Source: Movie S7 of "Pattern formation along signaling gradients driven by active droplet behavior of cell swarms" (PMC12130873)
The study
The authors film Dictyostelium amoebae feeding on their bacterial food source (Klebsiella) on agar. Feeding populations clear the bacteria as an advancing feeding front. The authors combine imaging at several scales with a mathematical model to study how cell groups move and organise along the nutritional gradient that they themselves shape.

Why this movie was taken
On an open lawn the front expands as a ring. Here feeding fronts are confined to thin lines of bacteria so that front behaviour can be measured unambiguously and used to calibrate the model. Wild-type cells; the exact strain is not stated for this movie. Macrophotography, apparently with a USB microscope and without fluorescent markers, so brightness and colour report no specific molecule. One view with several roughly horizontal parallel lines. The paper's general protocol is one image every 2 min; the frames here appear to be about 16 min apart. The printed clock, read as h:min, runs from 00:14 to 23:26. Scale bar 1 mm.

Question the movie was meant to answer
How do the shape and distribution of the cell population change, and with what timing, as it advances along a line of bacteria?

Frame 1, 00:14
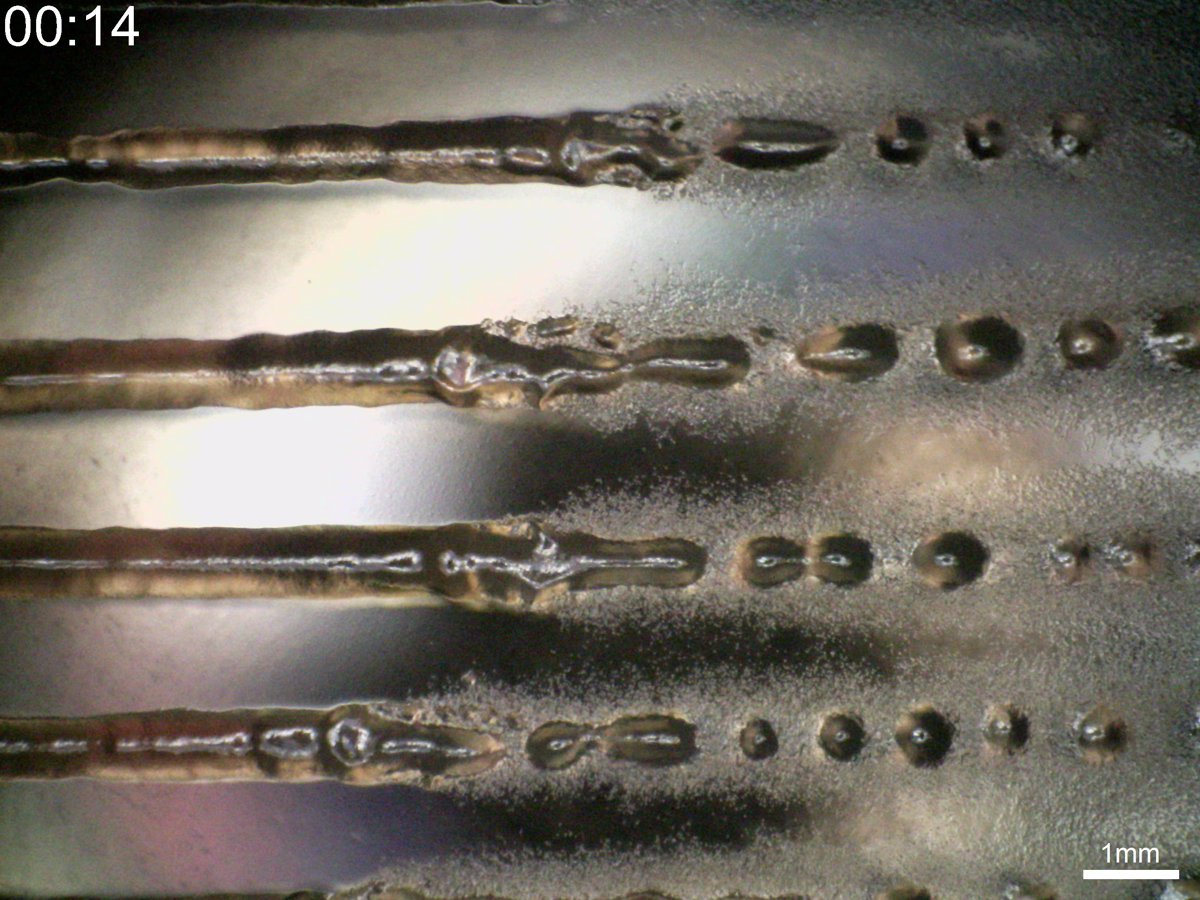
Dictyostelium amoebae are eating their way along parallel, glossy ridges of Klebsiella, each about 0.5-0.8 mm wide, laid on agar. From other work, the amoebae crawl toward bacterial products such as folate and engulf the bacteria, using one receptor, fAR1, for both (PMC5969738). Because they also break folate down, they create and carry their own gradient: leading cells are dense and well directed, while cells behind lose direction (PMC4794234). Starved cells elsewhere switch to cAMP signalling and aggregate after several hours. Confining the food to a line turns an expanding ring into nearly one-dimensional advance, so front speed, population shape and cells left behind can be followed over time.

Feeding is already well established. Ahead of the fronts the ridges are continuous and the agar beside them is smooth, with no obvious amoebae. Behind, a grainy carpet, most likely single amoebae and small clusters, covers the agar and spans the gaps between lines. At the boundary the ridge becomes a swollen, uneven mass with grains along its flanks; in the authors' fluorescent open-lawn movies, the matching bulge is a thick swarm of amoebae mixed with bacteria. The smooth, glossy islands in the cleared stretch are therefore most likely not uneaten food but cohesive clumps of cells shed before filming began, because rounded pieces behind those labelled fronts are packed with amoeba nuclei. The fronts are staggered between lines, each offering a separate measurement.

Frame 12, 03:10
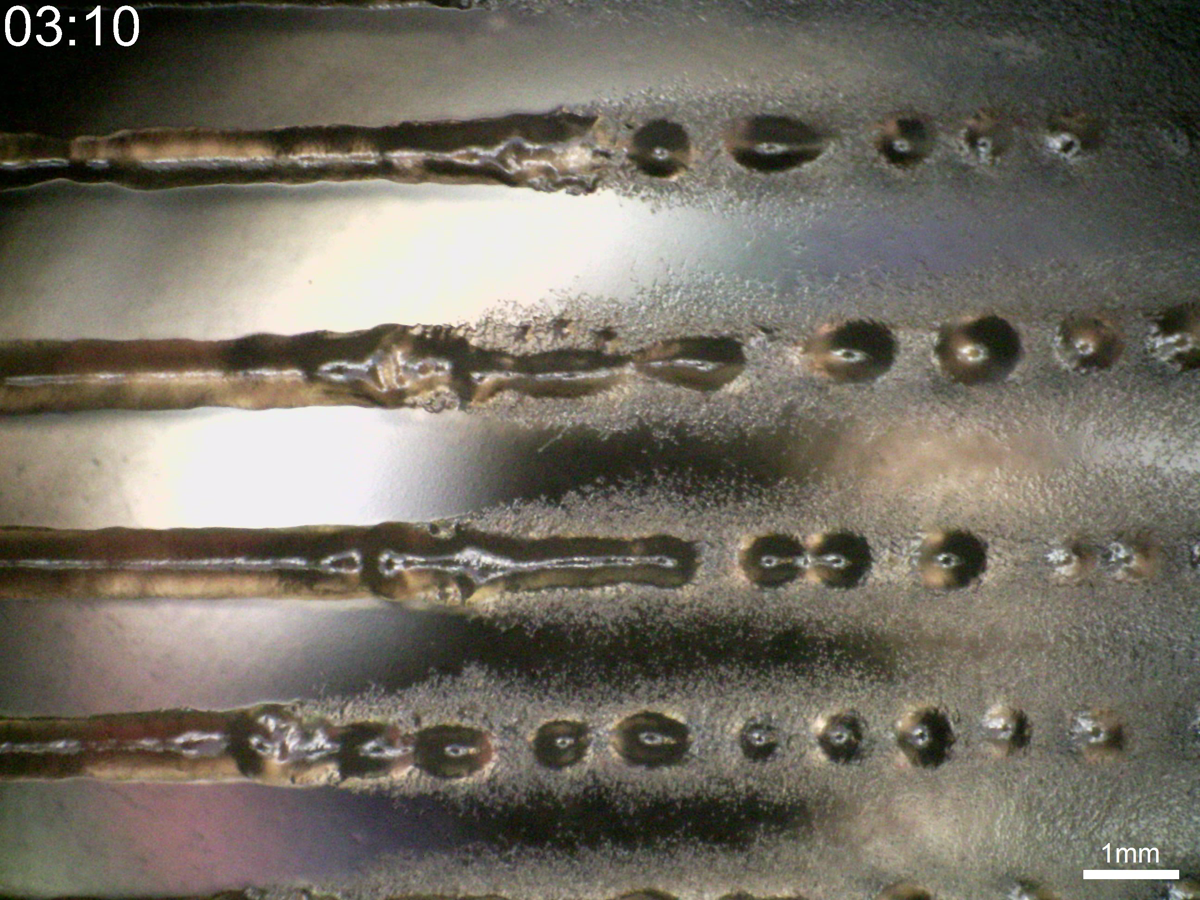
The amoebae advanced along all four measurable lines at a similar pace. The swollen, uneven zone where they meet intact Klebsiella moved about 0.6-0.8 mm up the food in just under 3 h, roughly 4 µm/min, as the grainy carpet of cells spread along the flanks. The population keeps its thickened leading zone, probably because fed cells divide there and chase the bacterial attractant they are depleting.

The rear hardly follows. In the third line the tail tip stayed almost still, so the tail lengthened. In the top and bottom lines the tail necked and pinched off a rounded island by about 02:00-03:10, and the bottom line's older dumbbell split in two. Shedding is thus caught in the act: islands are made behind the front, and are most likely cohesive groups of amoebae left behind. Their rounding suggests surface-tension-like behaviour, from cell adhesion or the fluid film. A newly shed piece may still hold some bacteria, which this view cannot show. Some of the oldest islands are flattening, perhaps as cells disperse.

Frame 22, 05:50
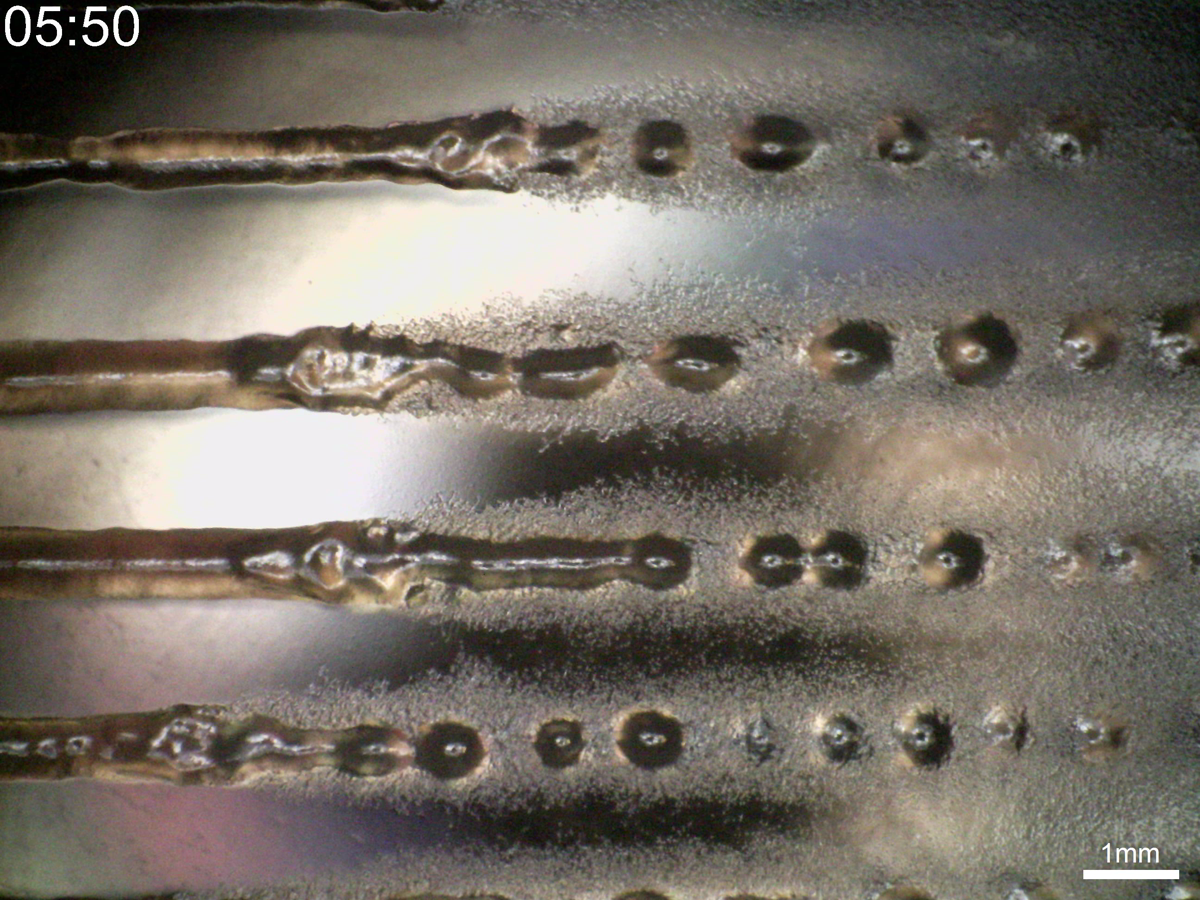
The feeding population keeps advancing while shedding its rear in pieces. The thickened, wrinkled zone has moved roughly 0.5-1 mm into fresh Klebsiella in each line over 2 h 40 min (about 3-6 µm/min). Feeding and division probably sustain it, with new cells balancing those left behind. The carpet of amoebae follows along the flanks and also spreads sideways where the front has just passed. There, the smooth agar between the second and third lines narrowed from about 0.9 to 0.6 mm, roughly 1 µm/min per side, and from about 04:46 some cells push out in short, branching files. Spreading several times slower than the advance along the food suits cells that are only weakly guided once the bacteria beside them are gone.

The rear lags and breaks up in place. In the second line the tail's end island became fully separate, and from about 04:00 a new neck formed behind the swelling, marking off the next segment. By 05:50 the top line is necking too, and the third line's near-stationary tip has rounded into a bulb. Older islands barely move, so shedding resembles a stretched, cohesive column breaking up, perhaps through cell adhesion or fluid surface tension. No inward streams are visible, so cAMP aggregation is not evident. One small island in the bottom line has flattened further, probably as cells disperse.

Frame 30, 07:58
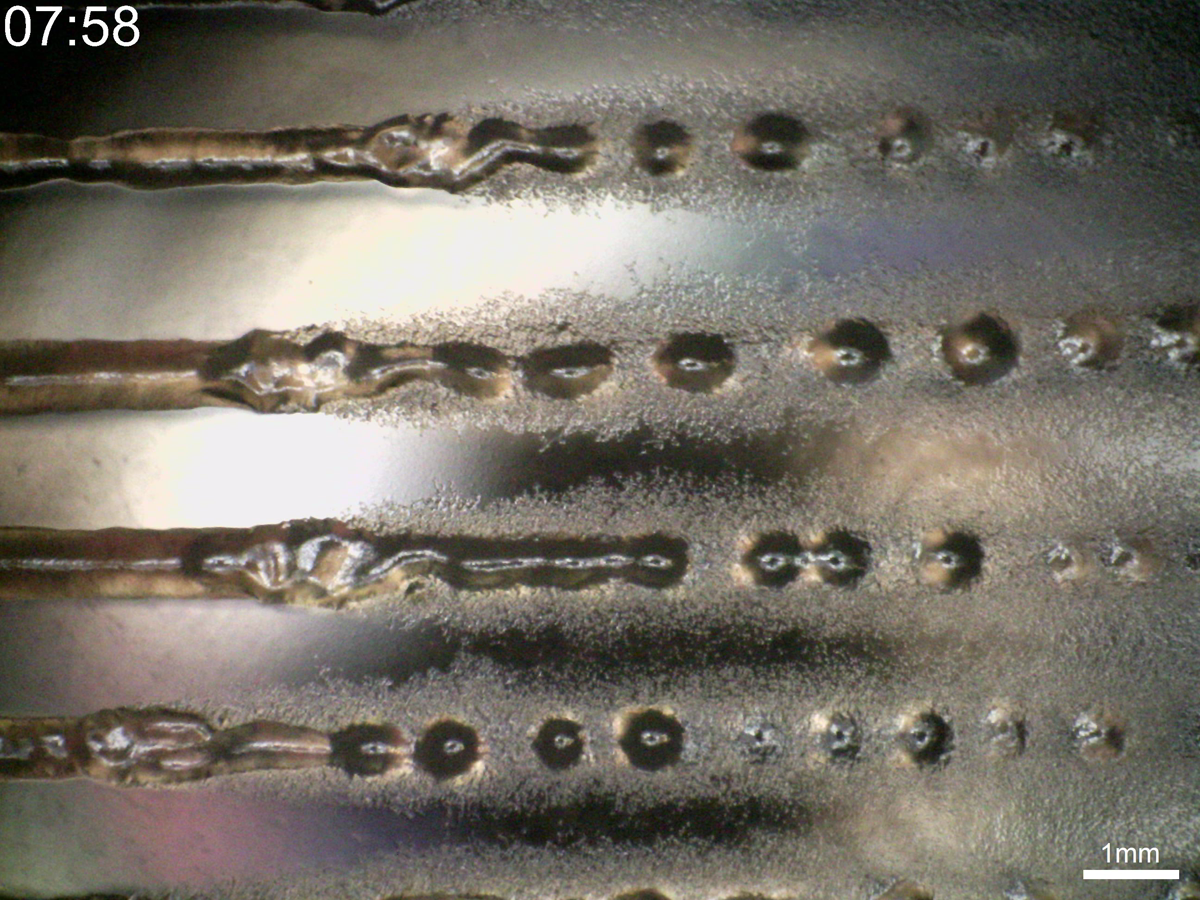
The feeding fronts keep advancing at a similar pace while their rears stay put, so the population is stretched between moving cells and an anchored tail. Over about 2 h the swollen zone moved roughly 0.4-0.7 mm into intact Klebsiella (about 3-5 µm/min), and the flanking carpet of amoebae crept forward with it. The swelling's folds were continually reshaped but it kept roughly its length, except in the bottom line, where it elongated. This fits a moving zone of feeding and division that leaves material behind, though division cannot be seen here.

Shedding is slower than advance. In the top line, the neck I noted at 05:50 has not pinched off; the swelling instead drew out a longer, thinner tail. The third line's tail also lengthened behind a fixed tip, without breaking. In the second and bottom lines, segments behind the swelling became more rounded and better defined, probably through cohesion or surface tension. A small older island in the top line flattened, perhaps as cells dispersed.

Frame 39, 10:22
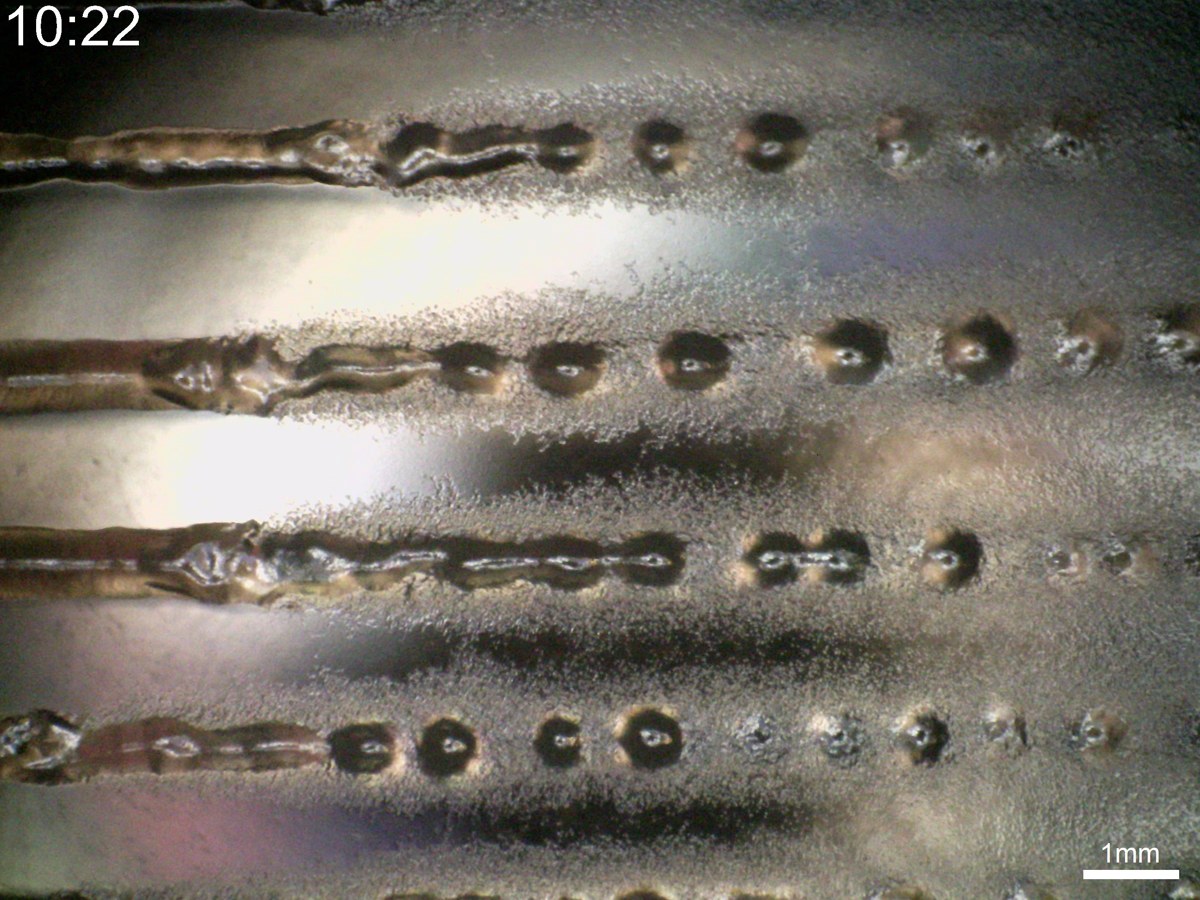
The feeding fronts keep their pace, and the swellings now release their rear portions as new segments. Over 2 h 24 min they moved roughly 0.5-0.8 mm into intact Klebsiella (about 3-6 µm/min), with the flanking amoebae following. A waist formed just behind the swelling in the second line by about 08:46 and sharpened at the rear of the top line's swelling by 10:22. In the bottom line, the elongated swelling divided: its leading part ran on to the edge of the view, while its rear stayed as a long segment. So tail is laid down in lengths, not only drawn out steadily, as I implied at 07:58. Cells at the back probably lose the food-derived gradient as those ahead consume it.

Each segment is then remodelled almost in place. The third line's tail, still fixed at its tip, has become scalloped without separating, consistent with cohesion or surface tension rounding it into future islands. Older islands barely changed, and no aggregation streams are visible.

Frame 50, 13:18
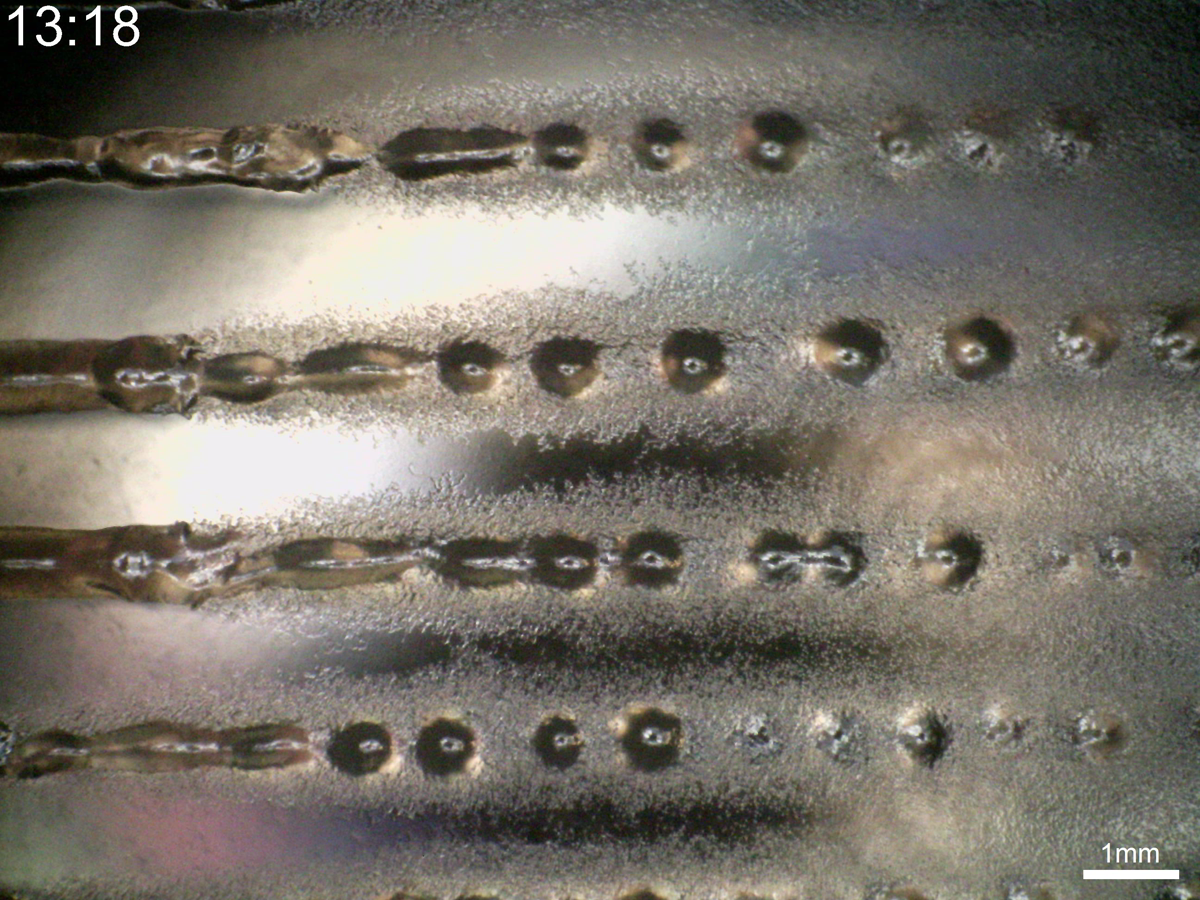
The scalloped tails now break up as I suggested at 10:22, while the feeding fronts keep moving into fresh Klebsiella. In the third line the end lobe has nearly or fully pinched off, and a deep neck isolates the length behind the swelling. In the top line the waist seen at 10:22 gave way by about 12:00, leaving the whole tail, about 1.5 mm long with a lobe at its end, as a free-standing piece. The remaining segments narrow between rounded lobes with their centres nearly fixed, as expected if cohesion or surface tension gathers material locally.

The second line shows shedding most clearly: its swelling developed a waist, split into a leading bulb and a small rear lobe by about 11:58, then left the lobe behind. The bulb shortened, so feeding and division probably have to rebuild the swelling after each loss. Fronts in the second and third lines advanced about 0.5-0.6 mm (about 3-3.5 µm/min).

The top line also behaves differently at its front: its wrinkled zone lengthened by well over 1 mm, mostly late, while its flanking amoebae advanced only about 0.6 mm. Deformation of the bacterial ridge may therefore be outrunning the cells; in the authors' labelled side view, a raised lip of bacteria lies ahead of the amoebae. The bottom front has left view.

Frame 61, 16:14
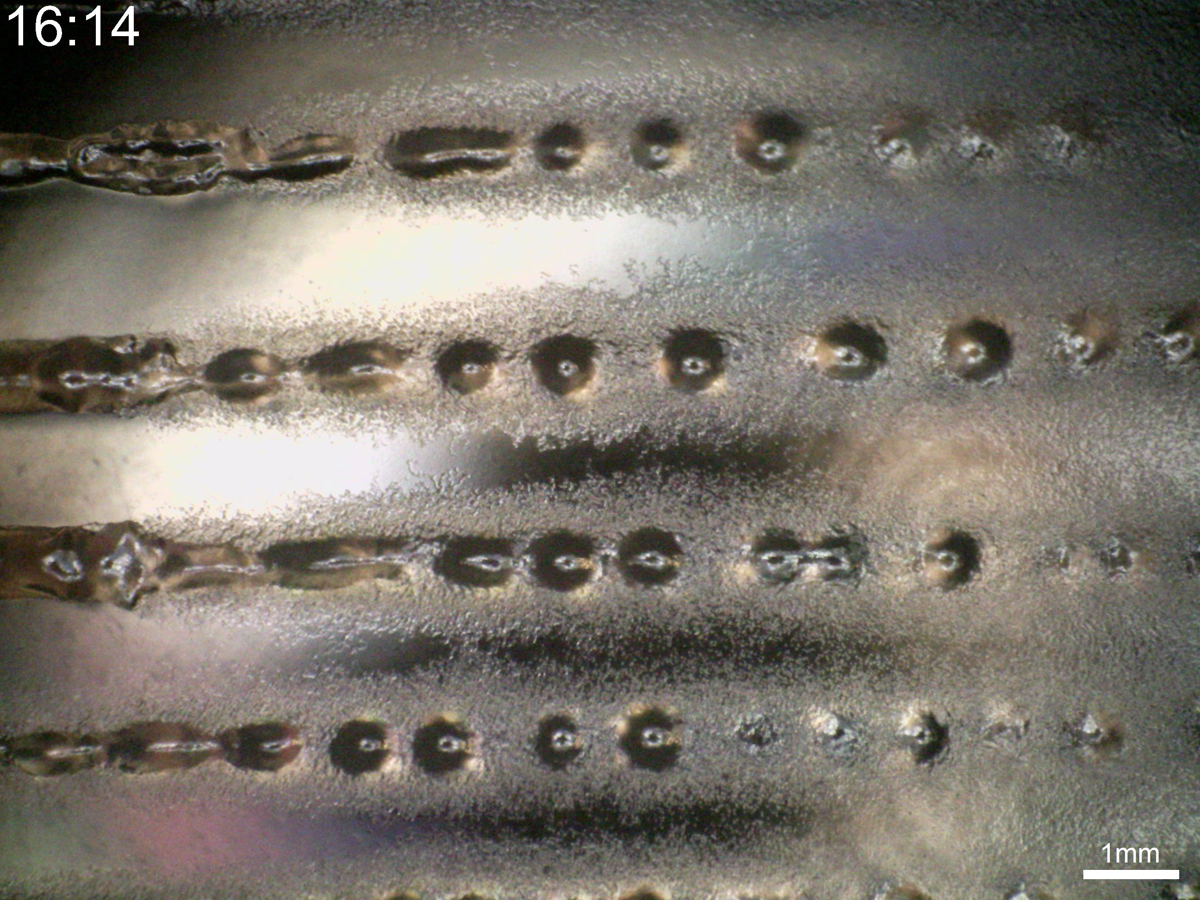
The feeding swellings are rebuilding after their losses, while the tails behind them resolve into nearly stationary islands. In the second line, the bulb's leading edge advanced about 0.6 mm into fresh Klebsiella (about 3 µm/min). Its rear advanced less, so the bulb grew from about 1 to 1.5 mm long, as I predicted at 13:18. Continued feeding and division probably supply the added cells, although incorporation of more of the bacterial ridge would also lengthen it. The third line's swelling kept pace, drawing out a new tail.

In the top line, the wrinkled zone's front moved only about 0.3 mm while a rear length was marked off by a neck from about 14:06 and stayed joined by a low bridge, so the zone shortened as flanking amoebae crept forward. This supports the idea that ridge deformation had briefly outrun the cells.

Necks deepened in the third and bottom lines, leaving rounded lobes roughly 0.9-1.25 mm apart; second-line pieces sit up to about 1.5 mm apart. Such a loosely regular spacing suits a cohesive column breaking up, perhaps through adhesion or surface tension, with the uneven shedding of the swelling adding variation. The older dumbbell in the third line has not split.

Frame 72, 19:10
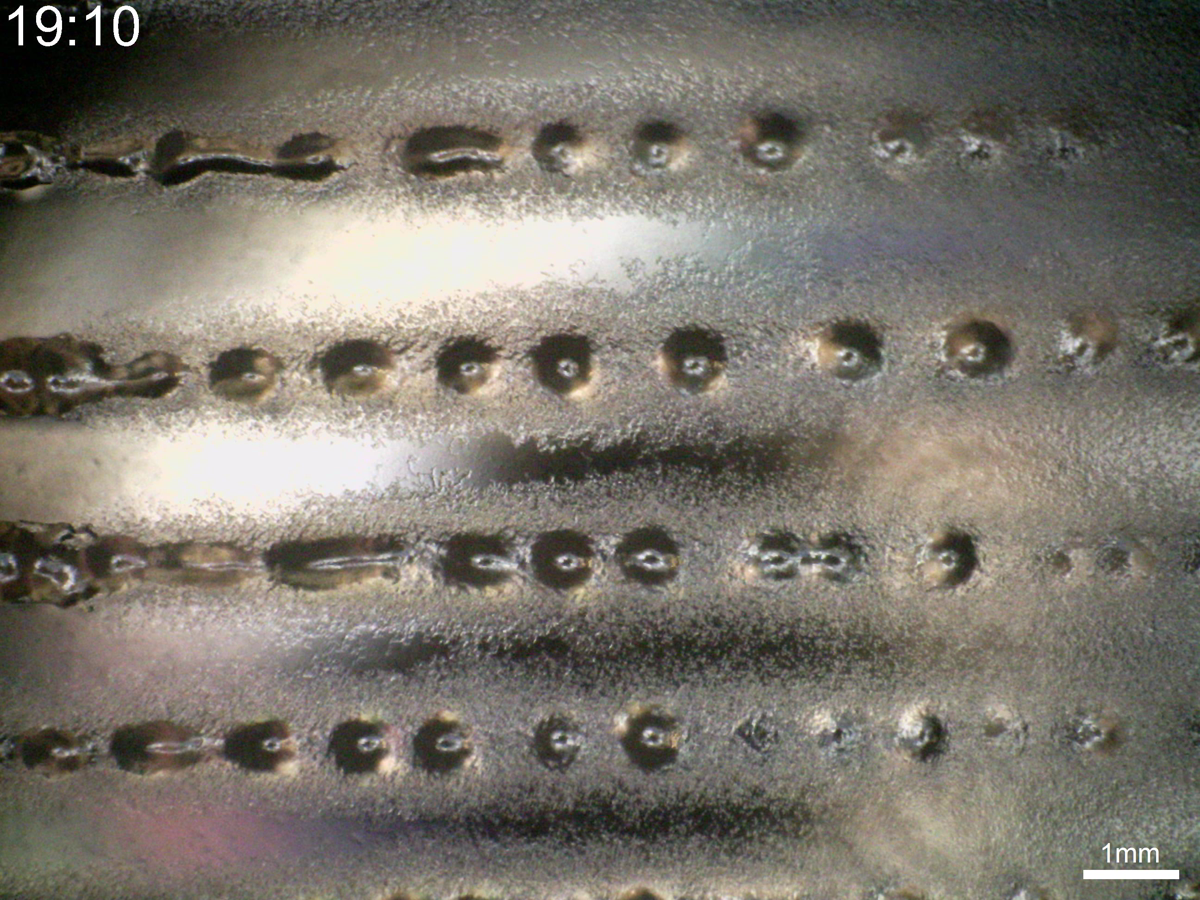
The feeding populations now leave the view on all lines, so what remains readable is how their rears become islands. In the top line, the broad wrinkled zone narrowed nearly in place into one long strand with the rear length it had never fully released, while wrinkling persisted only at the view's edge, beyond a thinning link. Its rear thus shifted about 2 mm in 3 h, too fast for the steady front pace, so this is conversion of swelling into tail, probably as food there ran out.

The second line's rear lobe drew out into a tail with a nearly fixed tip, and the third line's widest part moved only about 0.5 mm (about 3 µm/min), lengthening its tail.

Behind them, the thin bridges between the second line's two youngest segments broke, and both rounded with little drift, again consistent with cohesion or surface tension. Bottom-line segments became better separated. The third line's dumbbell lost relief in both lobes without splitting, so beading does not always finish before an island starts to flatten. The older islands hold position without visible streams; a few small ones have flattened too, perhaps through cell dispersal.

